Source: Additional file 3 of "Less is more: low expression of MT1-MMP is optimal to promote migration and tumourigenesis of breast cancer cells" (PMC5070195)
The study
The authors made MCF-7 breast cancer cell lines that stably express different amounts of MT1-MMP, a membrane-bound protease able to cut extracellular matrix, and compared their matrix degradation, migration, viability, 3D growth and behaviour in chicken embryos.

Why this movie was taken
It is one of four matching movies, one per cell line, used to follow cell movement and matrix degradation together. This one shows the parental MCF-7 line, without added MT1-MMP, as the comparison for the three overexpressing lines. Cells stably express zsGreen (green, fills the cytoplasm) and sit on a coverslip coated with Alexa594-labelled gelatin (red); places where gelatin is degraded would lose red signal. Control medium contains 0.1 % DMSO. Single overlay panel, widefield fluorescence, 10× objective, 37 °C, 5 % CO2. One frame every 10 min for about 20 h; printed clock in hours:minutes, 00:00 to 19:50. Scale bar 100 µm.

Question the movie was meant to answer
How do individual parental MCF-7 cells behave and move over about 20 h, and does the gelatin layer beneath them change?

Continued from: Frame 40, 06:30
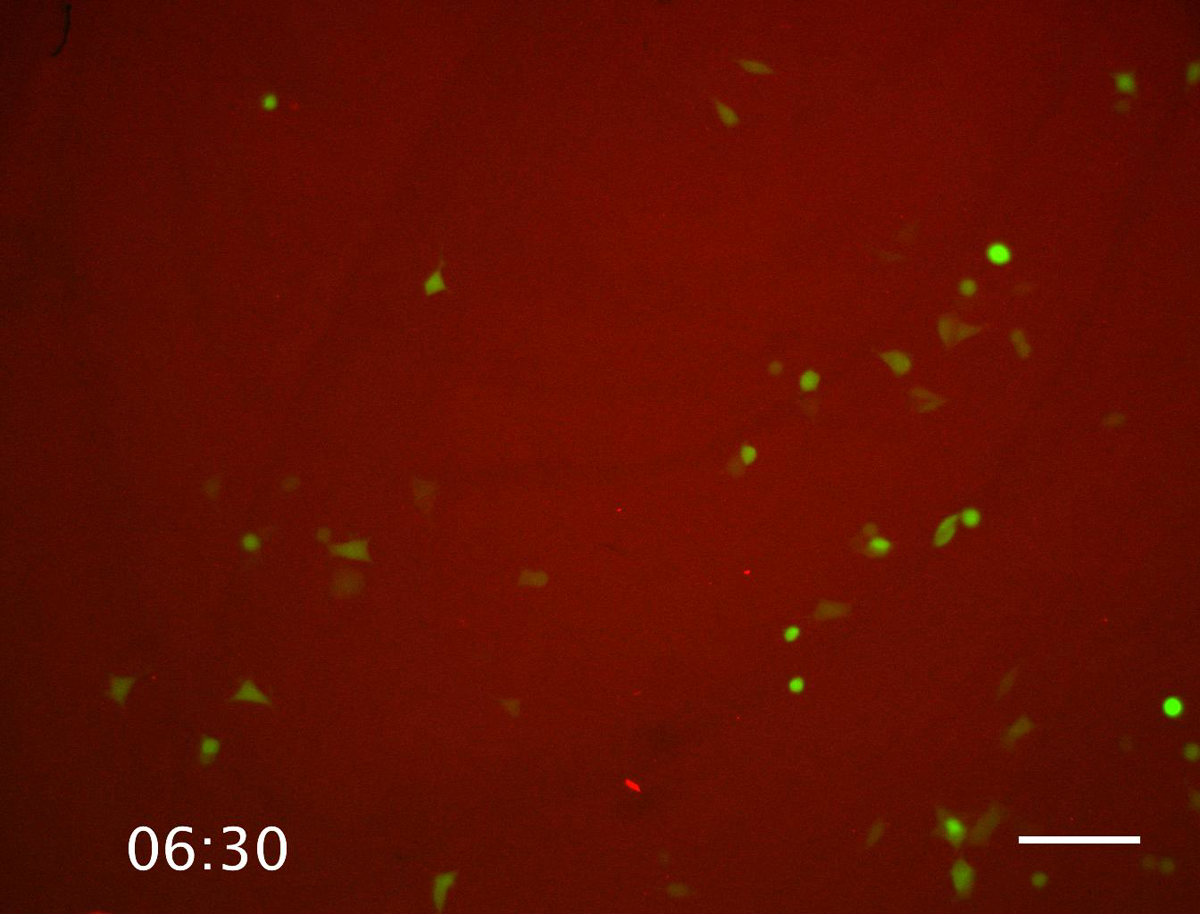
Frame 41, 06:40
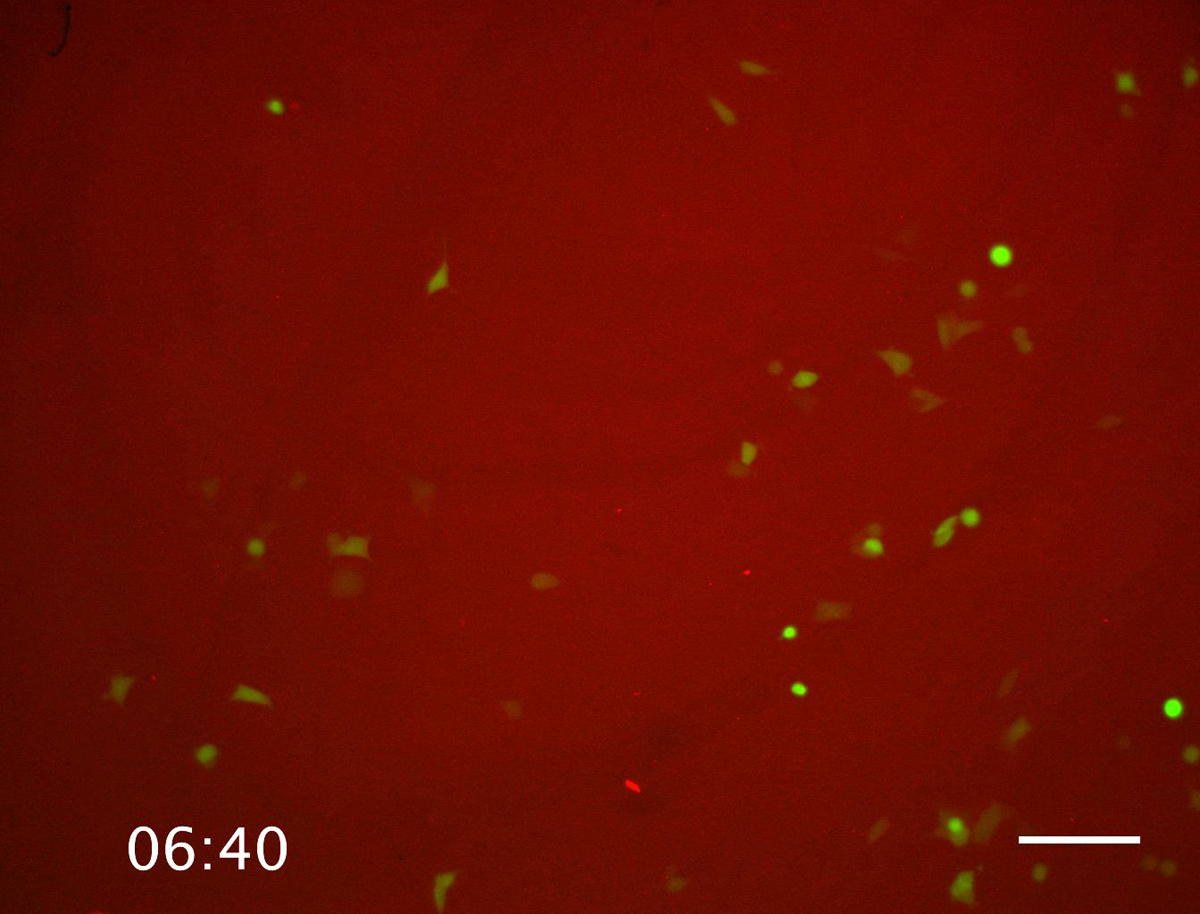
The suspected mitotic cell in the upper right cluster holds its round shape, about 20 µm wide with no furrow. That fits a cell in prometaphase or metaphase, but does not yet exclude simple detachment.

Around it, compact cells are regaining polarity. The round cell left of the cluster stretches into a lemon shape about 24 µm long with almost no shift of its centre, and the one below it turns angular against its dim neighbour. Both probably began gripping the gelatin at opposite edges. At lower left, the triangular cell does the reverse, losing its upper corner to become a wedge, as if one adhesion had let go.

The bright pair parts further, from about 43 to 48 µm, now mainly because the lower cell moves away. In the left group, a small dim cell closes onto its angular neighbour, so contacts are still forming while others are lost.

Newly uncovered gelatin shows no holes or tracks.

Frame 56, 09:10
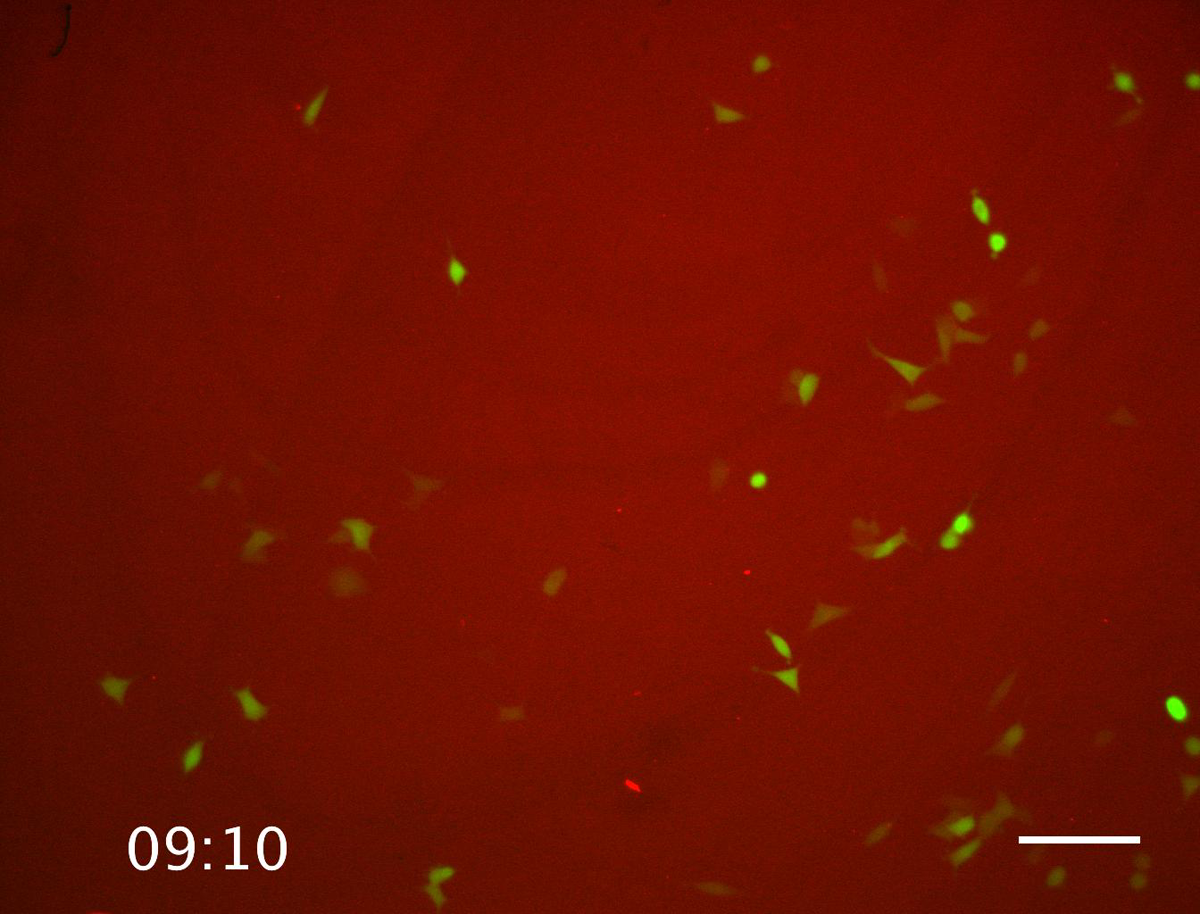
The parental cells are both proliferating and re-spreading, with three divisions. The smooth ball in the upper right cluster was mitotic: it splits by 07:00, settling the earlier doubt. Its daughters look like one body again at 07:10–07:30, stretch to about 50 µm by 08:00, then resolve end to end by 08:40 and stand about 30 µm apart at 09:10. They probably re-adhered and pulled in opposite directions, perhaps across a lingering midbody. In the right-hand group, the cell left of the leaf-shaped pair rounds up by 07:10 and becomes two equal bodies by 07:40, which flatten again by 08:30. The bright cell at the right edge, round since 05:00, becomes two touching bodies by 08:40, then a single oval outline.

The small top-left cell becomes a spindle by 08:20 with no daughters, favouring weak attachment over mitosis. The bright pair spreads into a spindle and a triangle, and its spacing falls from about 48 to 27 µm, so its parting was reversible too. A central cell rounds abruptly by 08:40, leaving its dim neighbour; mitotic entry and adhesion release both remain possible.

Gelatin beneath vacated sites remains unbroken, so about nine hours of traction and division have left no detectable clearance.

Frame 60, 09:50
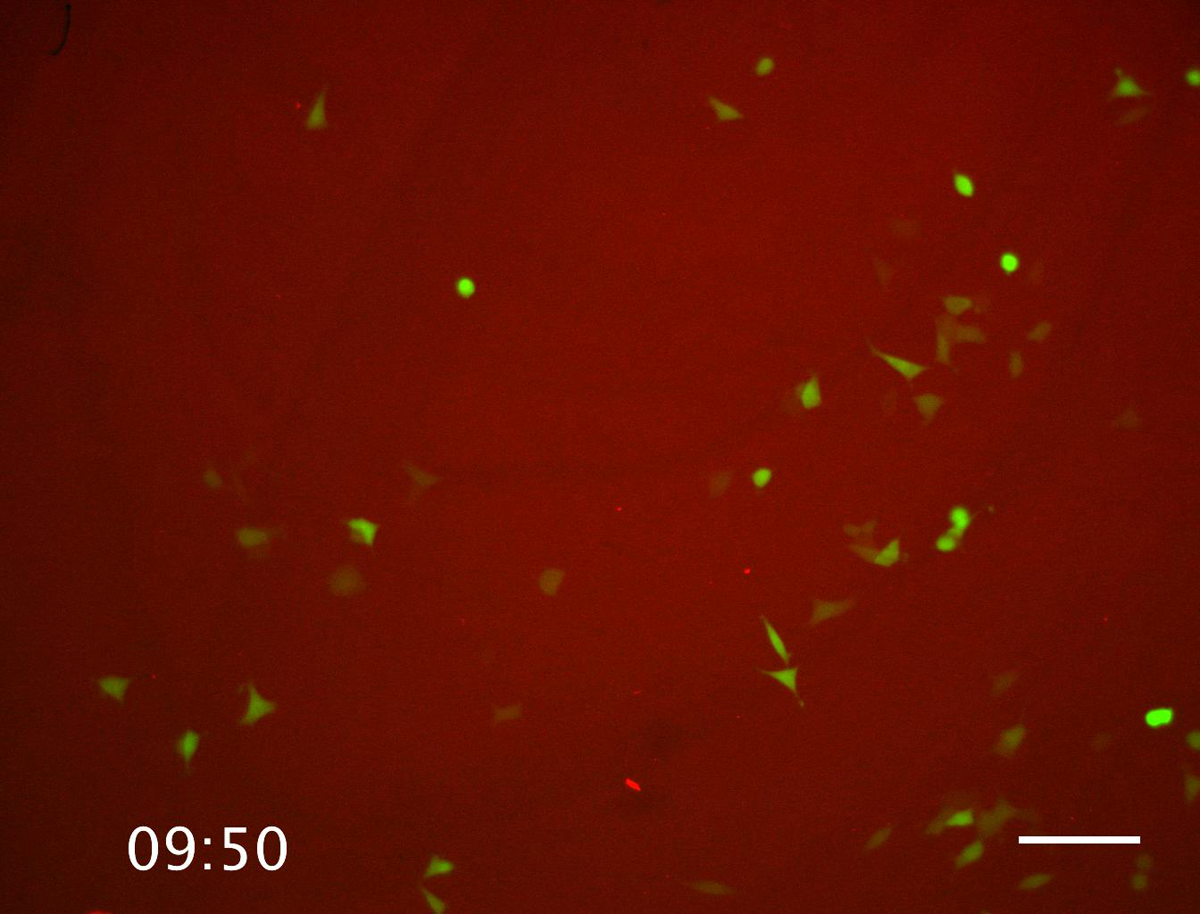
The daughters in the upper right cluster pull apart in steps rather than crawling away. Their spacing doubles from about 30 to 60 µm in the first ten minutes, pauses, then reaches about 75 µm by 09:40, and both lose their pointed ends and round up. Probably a last link, or adhesions still resisting tension, gave way and the cells recoiled; the link itself is not resolved.

The bright cell at the right edge shows two lobes again, strengthening the division call. Its halves stay joined while pivoting, and the pair wanders nearly 30 µm before partly returning, as if weakly anchored. The isolated spindle holds until 09:30, then collapses into a ball by 09:40; mitotic entry is possible, but it has rounded and re-elongated before. The central ball becomes slightly pointed without dividing, now favouring adhesion release.

Better-anchored cells keep polarising: the spindle beside the triangle lengthens to about 40 µm. Vacated gelatin remains unbroken.

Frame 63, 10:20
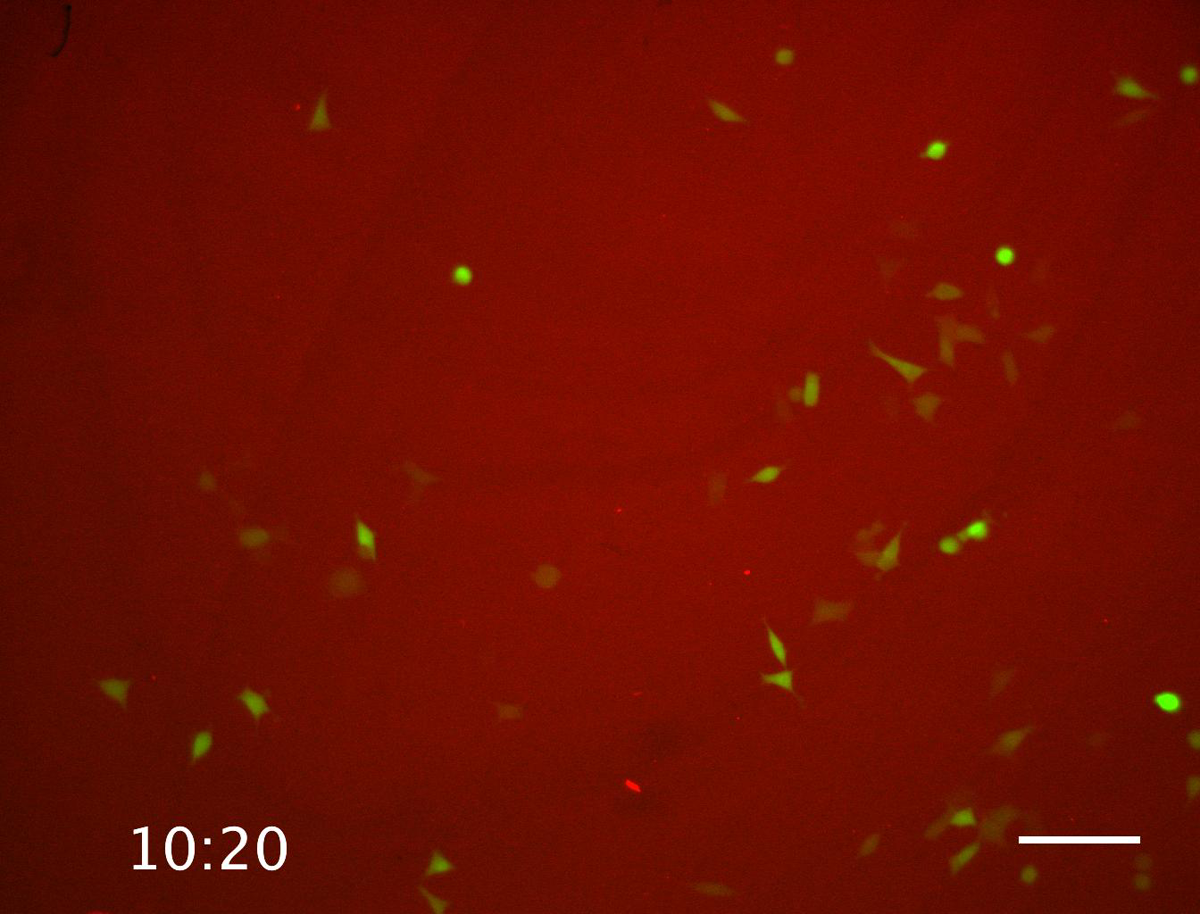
The parental cells keep swapping between weakly attached and polarised states, and the central ball now completes that switch. It grows a point by 10:00 and is a dimmer, two-ended spindle by 10:10 without daughters, which supports adhesion release over mitosis. At lower right a spindle does the opposite, rounding by 10:10; release or mitotic entry are both possible.

The separated daughters in the upper right cluster now behave unequally. One moves steadily away, about 10–15 µm per interval, widening their spacing from 75 to 105 µm while its sister stays near its place. Recoil alone therefore no longer explains their parting; the mover is probably crawling, though drift of a loosely held cell could contribute.

The bright body at the right edge loses its two lobes and becomes one oval with a small tip. Other sister pairs here have merged into one outline in the same way, so its daughters are probably overlapping or pressed together.

The isolated ball stays round without a furrow. Gelatin uncovered by moving or retracting cells remains unbroken.

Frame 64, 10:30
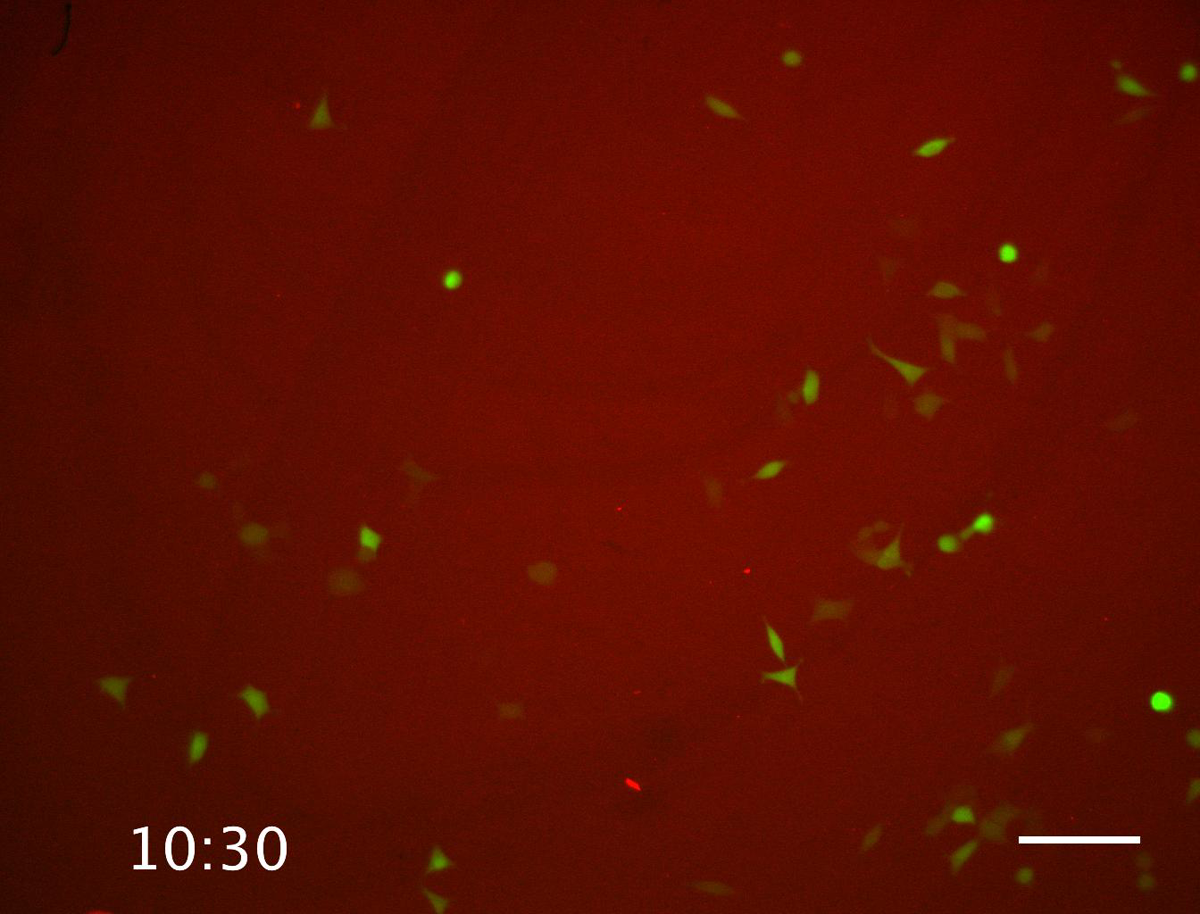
One daughter in the upper right cluster now grips the gelatin at both ends. The upper sister, a bright ball with a short point at 10:20, is a spindle about 35 µm long by 10:30. Its centre shifts only 2–3 µm and the other sister stays round, so spacing barely grows (about 105 to 108 µm). Protrusion here probably rebuilds polarity without yet producing travel.

In the right-hand group, the two bright bodies separate slightly, from about 28 to 33 µm, with a dimmer neck stretching between them. This group has held three cells since the 05:00 division, the two daughters and their round neighbour, so the neck is probably one daughter partly overlapping the upper cell; a trailing adhesion or intercellular tether would look similar. The diamond-shaped cell in the left group loses its upper tip and becomes compact, fitting adhesion release.

The isolated ball drifts about 9 µm without a furrow after some 50 min, still unresolved. The bright right-edge body rounds smoothly, so its two halves cannot be told apart.

Vacated gelatin shows no local loss.

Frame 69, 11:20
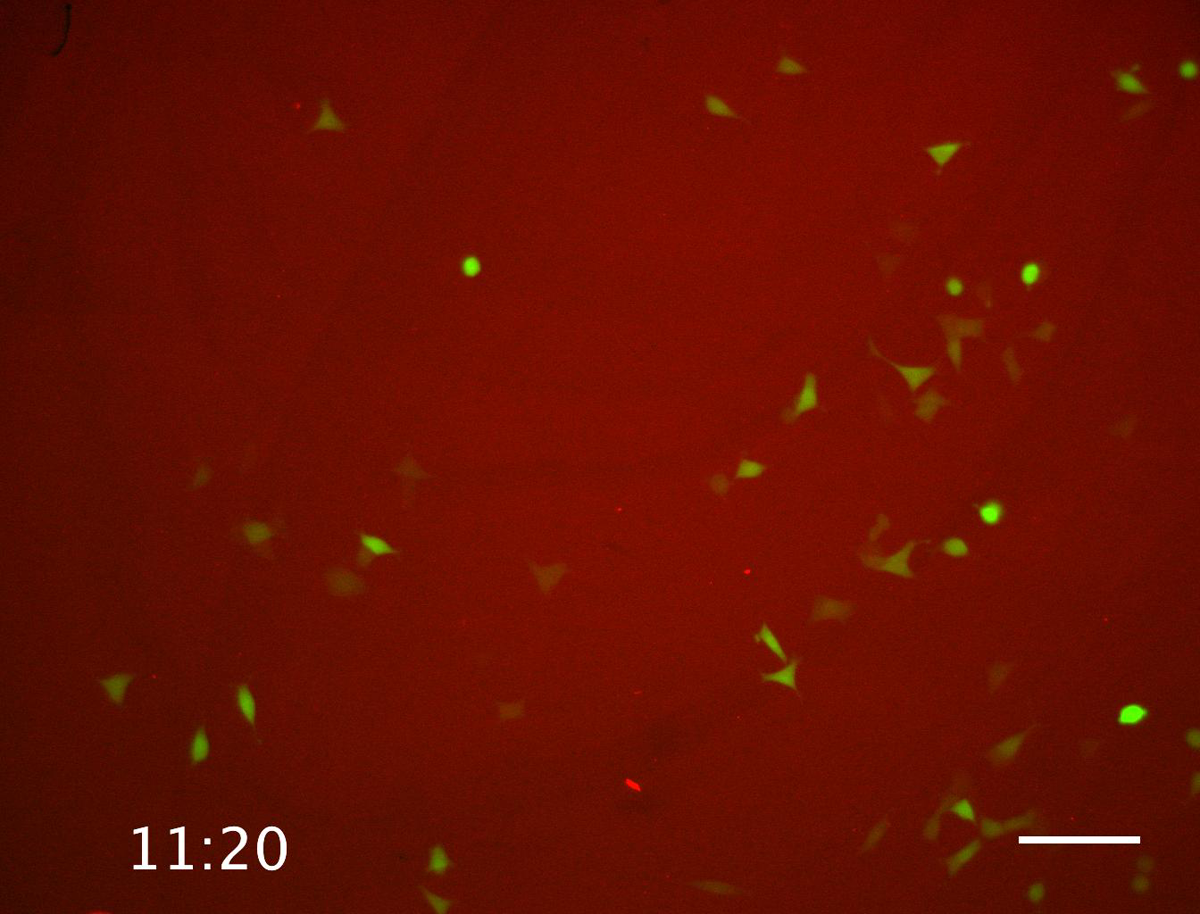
The cells continue to round and respread without leaving their neighbourhood, and the right-hand group again resolves into three cells. The dim neck under its upper cell draws in by 10:50 and stands beside that cell as a second lobe at 11:00–11:10; by 11:20 the two form one compact ball. The lobe is probably one of the 05:00 daughters, now gathered onto the old round neighbour while its sister stays behind as the separate lower body, though a large retracting protrusion is possible.

The upper sister in the upper right cluster broadens from a spindle to a triangle, probably gaining an adhesion. The round sister moves about 25 µm away, mostly before 10:50, then slows. Below them, a dim flat cell contracts into a brighter ball by 11:20, either releasing adhesions or entering mitosis.

The isolated ball has drifted about 19 µm with no furrow after some 100 min, making mitosis less likely. The top round cell becomes flat and pointed by 10:50, and the bright right-edge cell turns angular, both probably re-adhering. Vacated gelatin remains intact.

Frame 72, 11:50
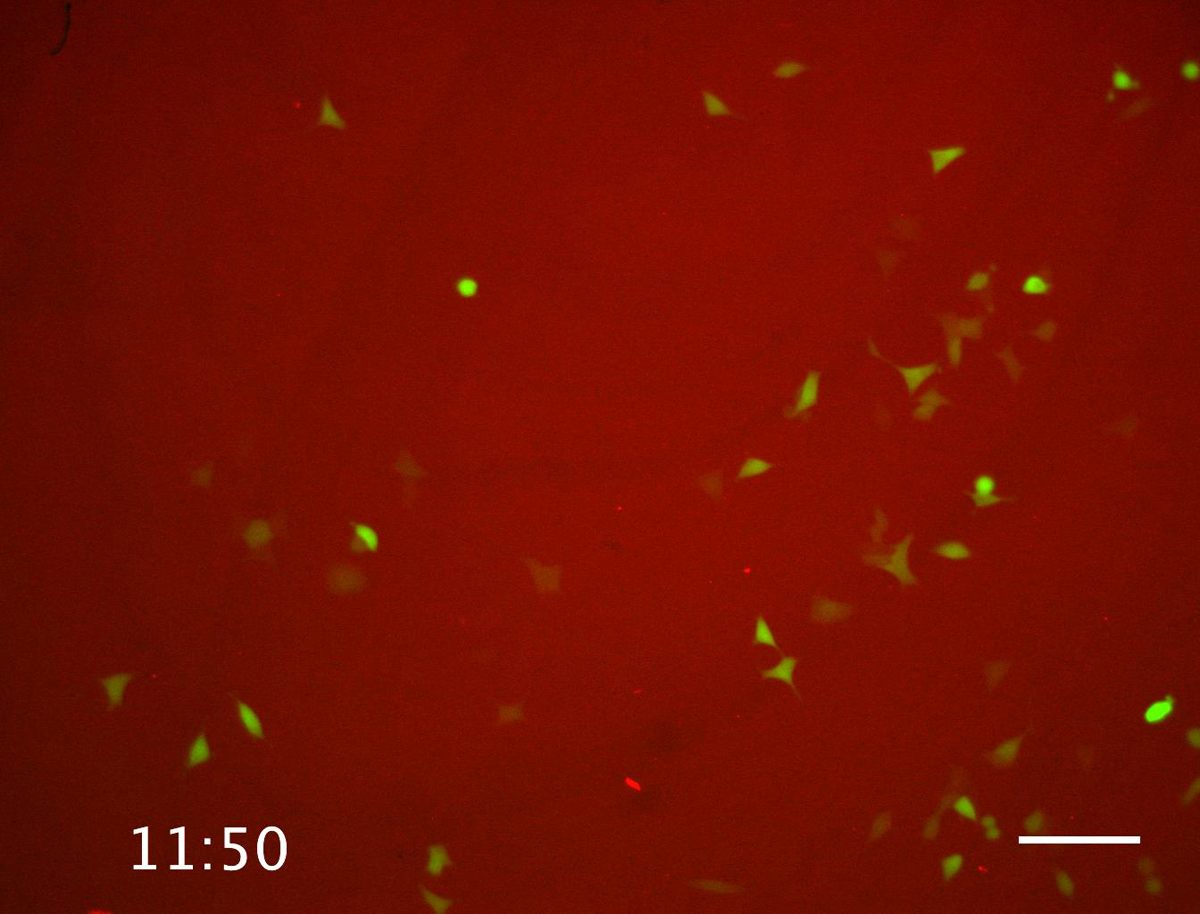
A cell at lower right divides. It pulls itself out of a flat, elongated group into a smooth ball at 11:30–11:40, and by 11:50 it is two small, equal, touching bodies, as expected after anaphase and cytokinesis.

The compact ball in the right-hand group reopens into two bodies, confirming two cells in contact. They stack at 11:30, and by 11:50 the lower one is flat, dimmer and pointed while the upper stays bright and round. The lower cell, probably a 05:00 daughter, has regained its grip on gelatin and spread beside its older round neighbour.

The very bright right-edge body stretches into a spindle with small knobs at both ends by 11:40, about 40 µm long, then shortens about 20 µm from its start. This fits opposed protrusions or blebs followed by retraction, and its two halves are still not resolved.

In the upper right cluster, the recently contracted ball turns angular and moves about 20 µm, favouring adhesion release over mitosis; the round sister gains a flat, pointed base as if re-adhering.

The isolated ball drifts farther without a furrow. Vacated gelatin shows no holes or tracks.

